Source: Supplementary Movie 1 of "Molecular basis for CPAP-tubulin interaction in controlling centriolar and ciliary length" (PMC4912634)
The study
The authors examine how the centrosomal protein CPAP binds tubulin through its PN2-3 domain (amino acids 319-394 of the human protein), using structural work, assays with purified proteins, human cells and flies. They compare the wild-type domain with two point-mutant versions, F375A and EE343RR.

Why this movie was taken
It is the wild-type condition of a cell-free microtubule end-tracking assay; the two mutants are filmed in separate movies. Microtubules stabilized with GMPCPP, a non-hydrolysable GTP analogue, are imaged by TIRF microscopy after adding purified wild-type PN2-3. The microtubules are the rods, shown in orange on a dark background; the paper text does not name the dye or say what the small scattered dots are. A single field is shown, labelled "PN2-3 wild type". The white arrowhead is not explained. The recording was made within 10 min after adding the protein; no clock is printed and the frame interval is not given. Scale bar 10 µm.

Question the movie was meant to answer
What happens, if anything, to the length and ends of stabilized microtubules over time in the presence of wild-type PN2-3, and how fast?

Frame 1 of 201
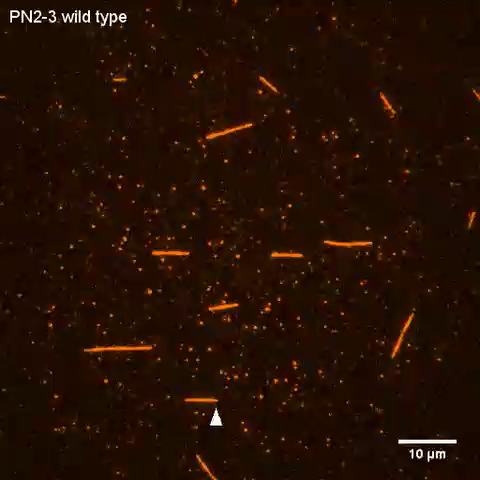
Microtubules are hollow tubes of αβ-tubulin dimers, stacked head to tail in protofilaments that join side by side, and they gain or lose subunits mainly at their ends. In an ordinary microtubule, GTP hydrolysis strains the lattice so that it shortens rapidly once its stabilizing cap is lost. GMPCPP is not appreciably hydrolysed, so these polymers keep a GTP-like lattice and, in other work, lose subunits only very slowly on their own. With that internal trigger removed, the assay asks whether CPAP's tubulin-binding PN2-3 domain alone can alter the ends. PN2-3 is known to bind tubulin dimers and has been reported to destabilize microtubules, so it might pull off terminal subunits, sequester released dimers, or cap the ends and hold length steady.

At this starting point the microtubules are intact: about a dozen straight, separate filaments, mostly 5–8 µm long and the longest near 12 µm, with continuous signal and no obvious gaps. The arrowhead sits by one end of a roughly 6 µm microtubule, presumably an end to follow. The scattered dots could be tubulin oligomers, tiny fragments or aggregates on the glass. PN2-3 is unlabelled as far as we are told, so its action must be read from length; one frame cannot show whether shortening has already begun.

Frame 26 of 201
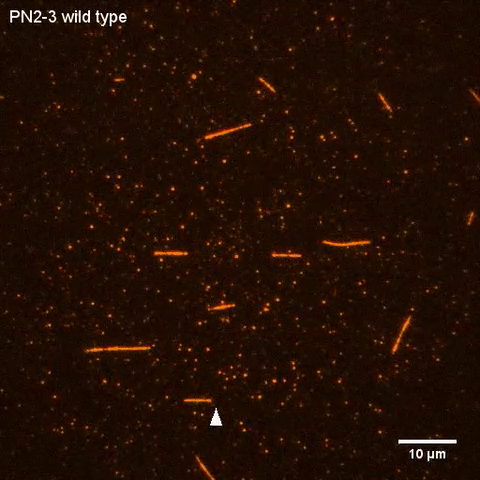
The microtubules are now losing tubulin from their ends, even though their GMPCPP lattice lacks the hydrolysis trigger for rapid shortening. The microtubule beside the arrowhead goes steadily from about 5.7 to 4.8 µm, with most of the loss at the marked end. Several others lose roughly 0.4–0.6 µm, and the steep filament at the right and the small central one lose more than 1 µm, the steep one at both ends. The curved and upper diagonal filaments barely change. The filaments stay continuous, so this is removal at the tips, not severing, and it argues against complete capping of the ends.

If frames are evenly spaced within the 10 min, the marked microtubule shortened by at least about 0.7 µm/min, against roughly 0.15 µm/min summed over both ends for ordinary GMPCPP microtubules in one other assay [PMC3921467]. PN2-3 is therefore probably weakening the hold on terminal dimers; simply sequestering dimers after release would not speed their departure. Unequal loss at the two ends could reflect plus/minus polarity, which is unmarked here. This field has no protein-free control.

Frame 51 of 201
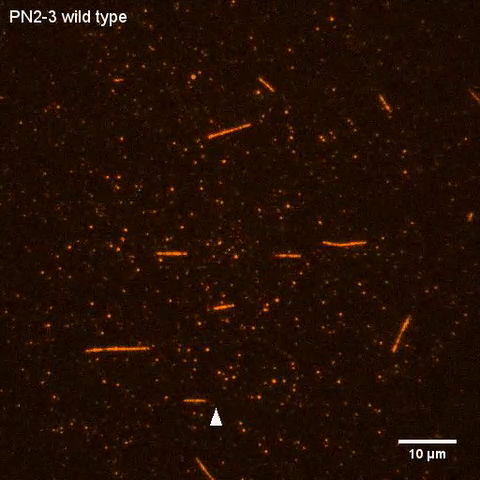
The microtubules keep losing tubulin, and the loss is now clearly one-sided. The marked filament shortens from about 4.8 to 3.9 µm by gradual retreat of its marked end, while its other end hardly moves. Four others lose roughly 0.6–1.3 µm, again mostly from one end; among them the upper diagonal filament, steady before, goes from about 8.4 to 7.8 µm. The short horizontal one right of centre loses most, much of it as a segment of about half a micrometre that dims within two or three frames, so release is not always smooth. The longest and the steep filaments change by only about 0.2 µm, and the lower filament crossing the field edge holds. Signal fades slightly across the field, probably from bleaching, but fading alone would not make a single end recede.

If the frames span no more than 10 min, the marked end still retreats at about 0.7 µm/min, close to its earlier pace, which suggests continuous subunit removal rather than an initial burst. Opposite ends of a microtubule expose different tubulin faces. CPAP's tubulin-binding domain occludes the β-tubulin surface exposed at plus ends [PMC11756378], so the fast end is probably the plus end, although polarity is unmarked. Why some filaments resist is unclear; lattice differences or attachment to the glass are possible.

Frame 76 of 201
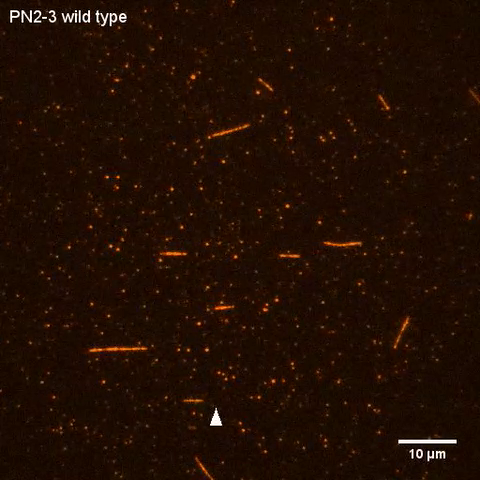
The microtubules go on losing tubulin from their tips, but not all at the same pace. The marked end recedes only about 0.5 µm (filament about 3.9 to 3.4 µm), nearly half its earlier pace, while several neighbours lose 0.6–1.1 µm, mostly from one end. The longest filament, earlier described as resistant, now shortens from about 11.1 to 10.1 µm with loss at both ends, so its stability was temporary. The upper diagonal filament draws its lower end back past a bright spot, which stays put like a tip; its own lattice falls from about 7.8 to 6.8 µm. The lower filament crossing the field edge still holds its visible end, and one very short filament has dwindled to a spot.

If evenly timed within 10 min, the faster ends retreat at about 0.6 µm/min or more, roughly 16 dimers per second for a 13-protofilament lattice. Loss does not scale with filament length, as expected for removal at tips. Changing rates within single filaments suggest that local lattice differences or glass contacts probably modulate dimer release, with PN2-3 still the likely driver. General dimming probably includes bleaching, which could slightly exaggerate apparent loss at faint tips.

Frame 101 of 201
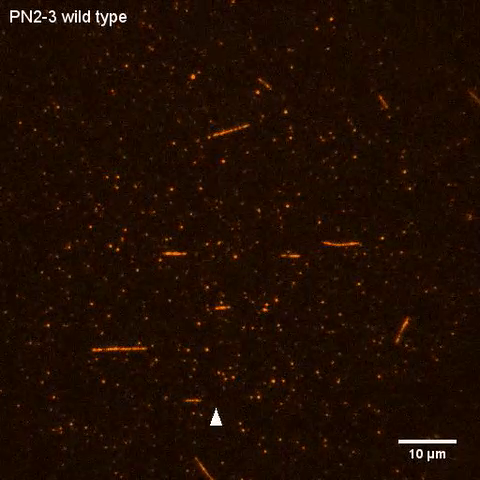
The microtubules keep losing tubulin gradually from their tips, and most now lose it more slowly. Typical loss is about 0.3-0.6 µm, against 0.6-1.1 µm for the faster filaments before, and the curved one almost pauses. The steep filament at the right still drops from about 6.0 to 5.0 µm, almost all from its lower end, so fast release remains possible: at least 0.8 µm/min on the same timing assumption. Slowing elsewhere could mean tighter local lattice or glass contacts, or less free PN2-3 as it binds released dimers; these frames cannot separate them.

The faster-losing ends point in different directions on different filaments. That argues against flow or drift and fits each microtubule's own polarity. Neither end is fully protected, though: the marked filament, now about 2.8 µm, recedes slightly at both ends. The longest loses about 0.5 µm, mostly from one end. The upper diagonal filament retreats only about 0.3 µm, to about 6.5 µm, and a dark gap now parts its lattice from the spot left at the old tip. The lower filament crossing the field edge has hardly moved its visible end over the last three intervals, so PN2-3's presence alone does not guarantee visible shortening.

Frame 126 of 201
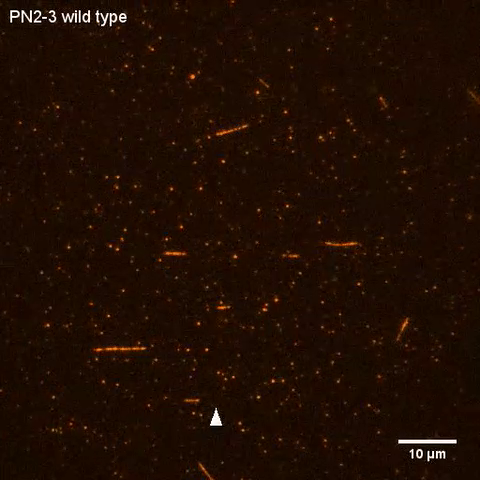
The microtubules go on losing tubulin from their tips, and the lower filament crossing the field edge, whose visible end had held, has now given way. That end retreats about 1.1 µm, at least 0.9 µm/min on the same timing assumption, and much of the loss falls within a few frames around 107–109. Its earlier stability was a delay and not lasting protection; probably a tighter stretch of lattice or a contact with the glass had been holding the tip, which then let go quickly.

The upper diagonal filament speeds up, from about 6.5 to 5.8 µm, all at its lower end, leaving the bright spot farther behind. The curved filament loses about 0.9 µm from both ends. The marked filament meanwhile changes little, from about 2.8 to 2.6 µm, and most others lose about 0.1–0.6 µm. Fast release this late argues against a general exhaustion of free PN2-3, suggested earlier as a cause of slowing. Conditions at each tip probably set the pace. The longest and the curved filament each shrink at both ends, so loss is not strictly confined to one polarity.

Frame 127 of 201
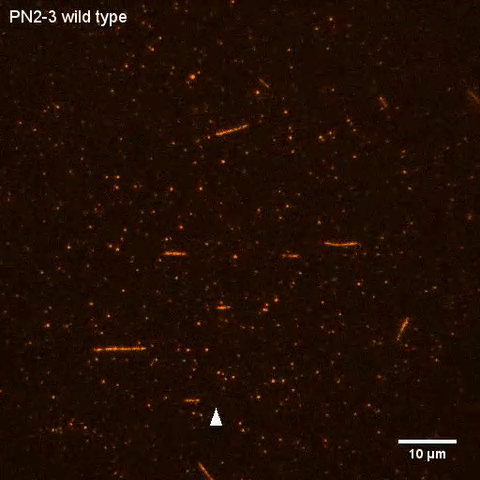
No microtubule visibly changes length in this single-frame step. The marked filament stays at about 2.6 µm, the upper diagonal one at about 5.8 µm, and the lower edge-crossing one that had just given way also holds. Evenly spaced frames within 10 min would be at most 3 s apart, so an end losing 0.8 µm/min would retreat only about 0.04 µm. That is roughly five dimer layers, or some 65 dimers from a 13-protofilament tube, and too little to resolve here. Loss could therefore be continuing or briefly paused.

The stillness does rule out a sudden collapse in this step. GDP microtubules that have lost their cap typically shorten by 10 µm/min or more, which would remove about 0.5 µm in 3 s and should be visible. No filament breaks either. Both points fit PN2-3 probably easing dimers off the tips gradually, without setting off a runaway loss of the lattice.

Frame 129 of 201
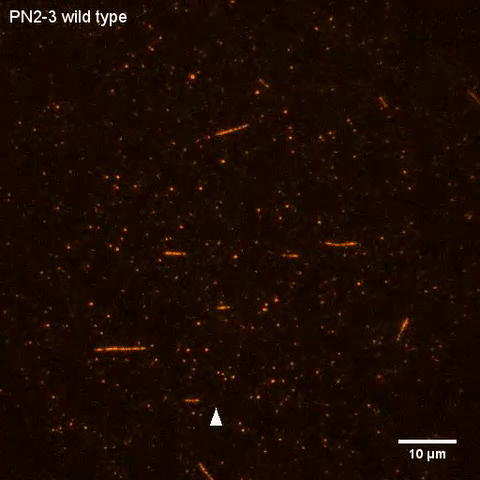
Over these two steps the microtubules show no shortening that stands clear of frame-to-frame flicker. The marked filament stays near 2.6 µm, the upper diagonal one near 5.8 µm, and the tips of the longest and the curved filaments shift only by about the uncertainty in locating a faint end. The background haze falls by about a quarter, but the filaments' own signal above it stays level, so this is not lattice loss. On the same timing assumption, at most 6 s has passed, so an end losing 0.8 µm/min would recede about 0.08 µm, still below what can be resolved here. Slow dimer release by PN2-3 may therefore be continuing unseen, while rapid collapse or breakage is again absent.

The small spots beyond the diagonal filament's retreated lower end stay in place while that tip holds still. The nearest was uncovered when the lattice drew back past it. It could be a tubulin remnant stuck to the glass at a surface contact, but a pre-existing aggregate would look the same.

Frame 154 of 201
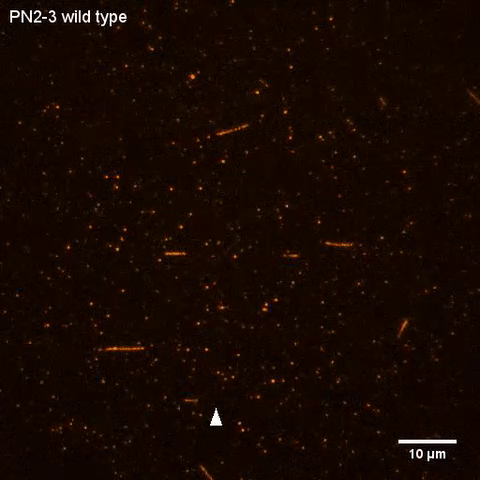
The microtubules are still losing tubulin from their tips, and the shortest are nearing complete disassembly. The small central filament, about 2 µm long, dwindles almost to a spot, and two faint short ones near the top are now only about 2.1 and 1.6 µm long and very dim, though bleaching may exaggerate their loss. No stable short remnant is protecting the central one.

The longest filament goes from about 8.9 µm to about 6.8 µm of continuous lattice. Late in the interval a stretch that was already weakly labelled goes nearly dark, leaving a short isolated patch beyond it at the old tip. The lattice may have opened behind its tip, so that release was not strictly from the very end, or the patch could be tubulin clinging to the glass or joined by lattice too faint to see. The steep and curved filaments each lose roughly 0.6–0.8 µm, the steep one at both ends, while the marked one loses only about 0.1–0.2 µm.

If timing is even within 10 min, the other faster ends retreat at about 0.4–0.5 µm/min or more, slower than the early best. PN2-3 therefore probably remains active, with local tip conditions setting each pace.

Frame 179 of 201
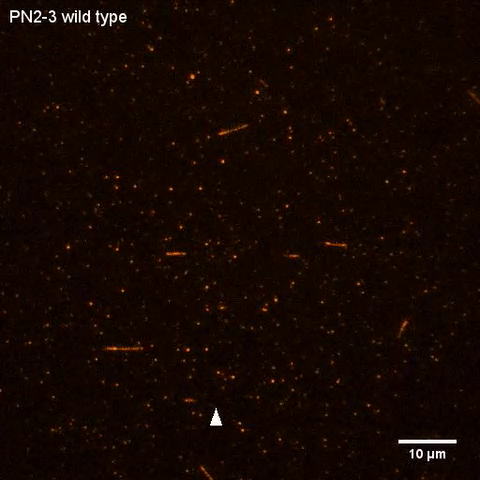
The microtubules keep losing tubulin from their tips, though sustained fast release is now largely confined to one filament. The curved filament shortens gradually from about 5.0 to 3.8 µm, almost all at one end while the other stays fixed. On the same timing assumption this is at least 0.9 µm/min, so release late in the recording can still match the early pace. PN2-3 probably remains available and active.

The longest filament loses the isolated patch beyond its tip, the last of it within a frame or two near 157, and its main lattice then holds at about 6.7 µm. The steep one hardly shortens. The marked filament stays near 2.4 µm and then drops to about 1.8 µm, mostly over a few frames around 175, while the upper diagonal one slips from about 5.8 to 5.3 µm. Pace therefore switches within individual filaments, which fits local lattice or surface contacts better than a change in the shared solution. The short one near the top right is reduced to a short, dim patch. Bleaching may exaggerate the faintest losses. No filament regrows.

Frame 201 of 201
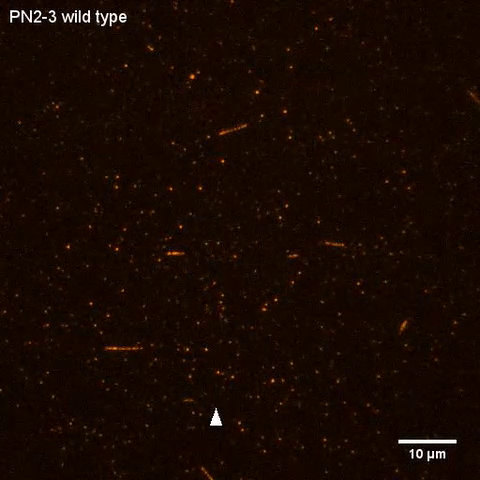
Most remaining microtubules are still losing tubulin from their tips as the recording ends, now by small amounts. The steep filament shortens from about 3.4 to 2.7 µm, mainly from its lower end, and the curved one and the two short horizontal ones near the centre lose roughly 0.3 µm each. The longest and upper diagonal filaments change by no more than about 0.1 µm. The two faint short ones near the top are almost gone, though bleaching may contribute.

The short filament right of centre, about 1.8 µm long, swings by up to about 30° near frames 194–195 and then settles back most of the way. It turns about a point near its middle, so probably only one surface contact still holds it, which gives some support to the idea that glass contacts steady these filaments.

The marked filament stays near 1.8 µm, from 5.7 µm at the start. If the recording spans no more than 10 min, it averaged at least 0.4 µm/min. The longest has lost nearly half its length but has held at about 6.7 µm for some 40 frames; whether that is another pause or a stable length cannot be told. No filament regrows. Wild-type PN2-3 probably promotes continuing but uneven dimer release, though attributing this firmly to tubulin binding needs a control without active protein.

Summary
A microtubule gains or loses αβ-tubulin mainly at its ends, and a GMPCPP lattice normally loses it very slowly because it lacks the strain produced by GTP hydrolysis. With wild-type PN2-3 present, these stable microtubules shortened through most of the recording. Times assume even frame spacing over at most 10 min.

By frame 76 (≤3.8 min) the marked microtubule had gone from 5.7 to about 3.4 µm and the upper diagonal one from 8.4 to about 6.8 µm, leaving a spot at its old tip. The lower filament crossing the field edge held its visible end from frame 26 to about 101, then lost about 1.1 µm before frame 126 (≤6.3 min). By frame 154 (≤7.7 min) the short central filament was almost gone. At frame 201 the marked filament was about 1.8 µm; the longest had gone from 11.7 to about 6.7 µm and held there from about frame 158.

Loss was mostly gradual and at the tips, usually greater at one end, with no visible regrowth and no whole-filament collapse. A few segments of about half a micrometre went within a few frames. PN2-3 is known to bind tubulin, so it probably weakens the hold on terminal dimers.

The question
Microtubules shorten from their ends. Seven measurable filaments lost about 3–6 µm each, averaging roughly 4 µm, or at least 0.3–0.6 µm/min per filament; faster spells reached at least 0.8 µm/min. Comparing frames 1, 76, 126, 154 and 201 shows this, and the single-frame step at 127 shows no sudden collapse.

The companion movies strengthen the link to PN2-3. With F375A, clearly measurable filaments kept their length to within about half a micrometre over 201 frames while they dimmed, so neither bleaching nor ageing of the lattice explains the wild-type loss. With EE343RR, most filaments shortened faster per frame and several vanished. This movie clearly answers what happens to length and ends. It answers "how fast" only partly: without a frame interval these are minimum rates, and bleaching blurs faint tips. Plus ends are not identified, and a protein-free control and polarity marks are still needed.

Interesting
1. Each microtubule has a fast and a slow end. After allowing for slight field drift, the fast end of several filaments lost about 3–4 µm and the slow end usually 0.2–1.2 µm. PN2-3 may act mainly on exposed β-tubulin at plus ends, or plus ends may simply be less stable. The asymmetry is well supported; its cause is not. Polarity-marked microtubules with and without PN2-3 would test it.

2. Ends pause and then release. The edge-crossing filament held until about frame 106, then let go within a few frames; the longest lost its last tip patch abruptly and then paused. Lattice irregularities or glass contacts could hold dimers, and one short filament pivoted about a single point near frame 195, as a tethered rod would. The delays are clear; the mechanism is a guess, and video compression may sharpen the steps. Varying surface tether density and plotting tip position over time would help.

3. Surviving lattices dim and some become patchy, and a dark gap opened behind the tip of the longest one near frame 147. The dimming is probably mostly bleaching, as the F375A filaments dim too, but partial protofilament loss or an opening inside the lattice is possible; confidence in the latter is low. Varying illumination and examining PN2-3-treated microtubules by electron microscopy would separate them.

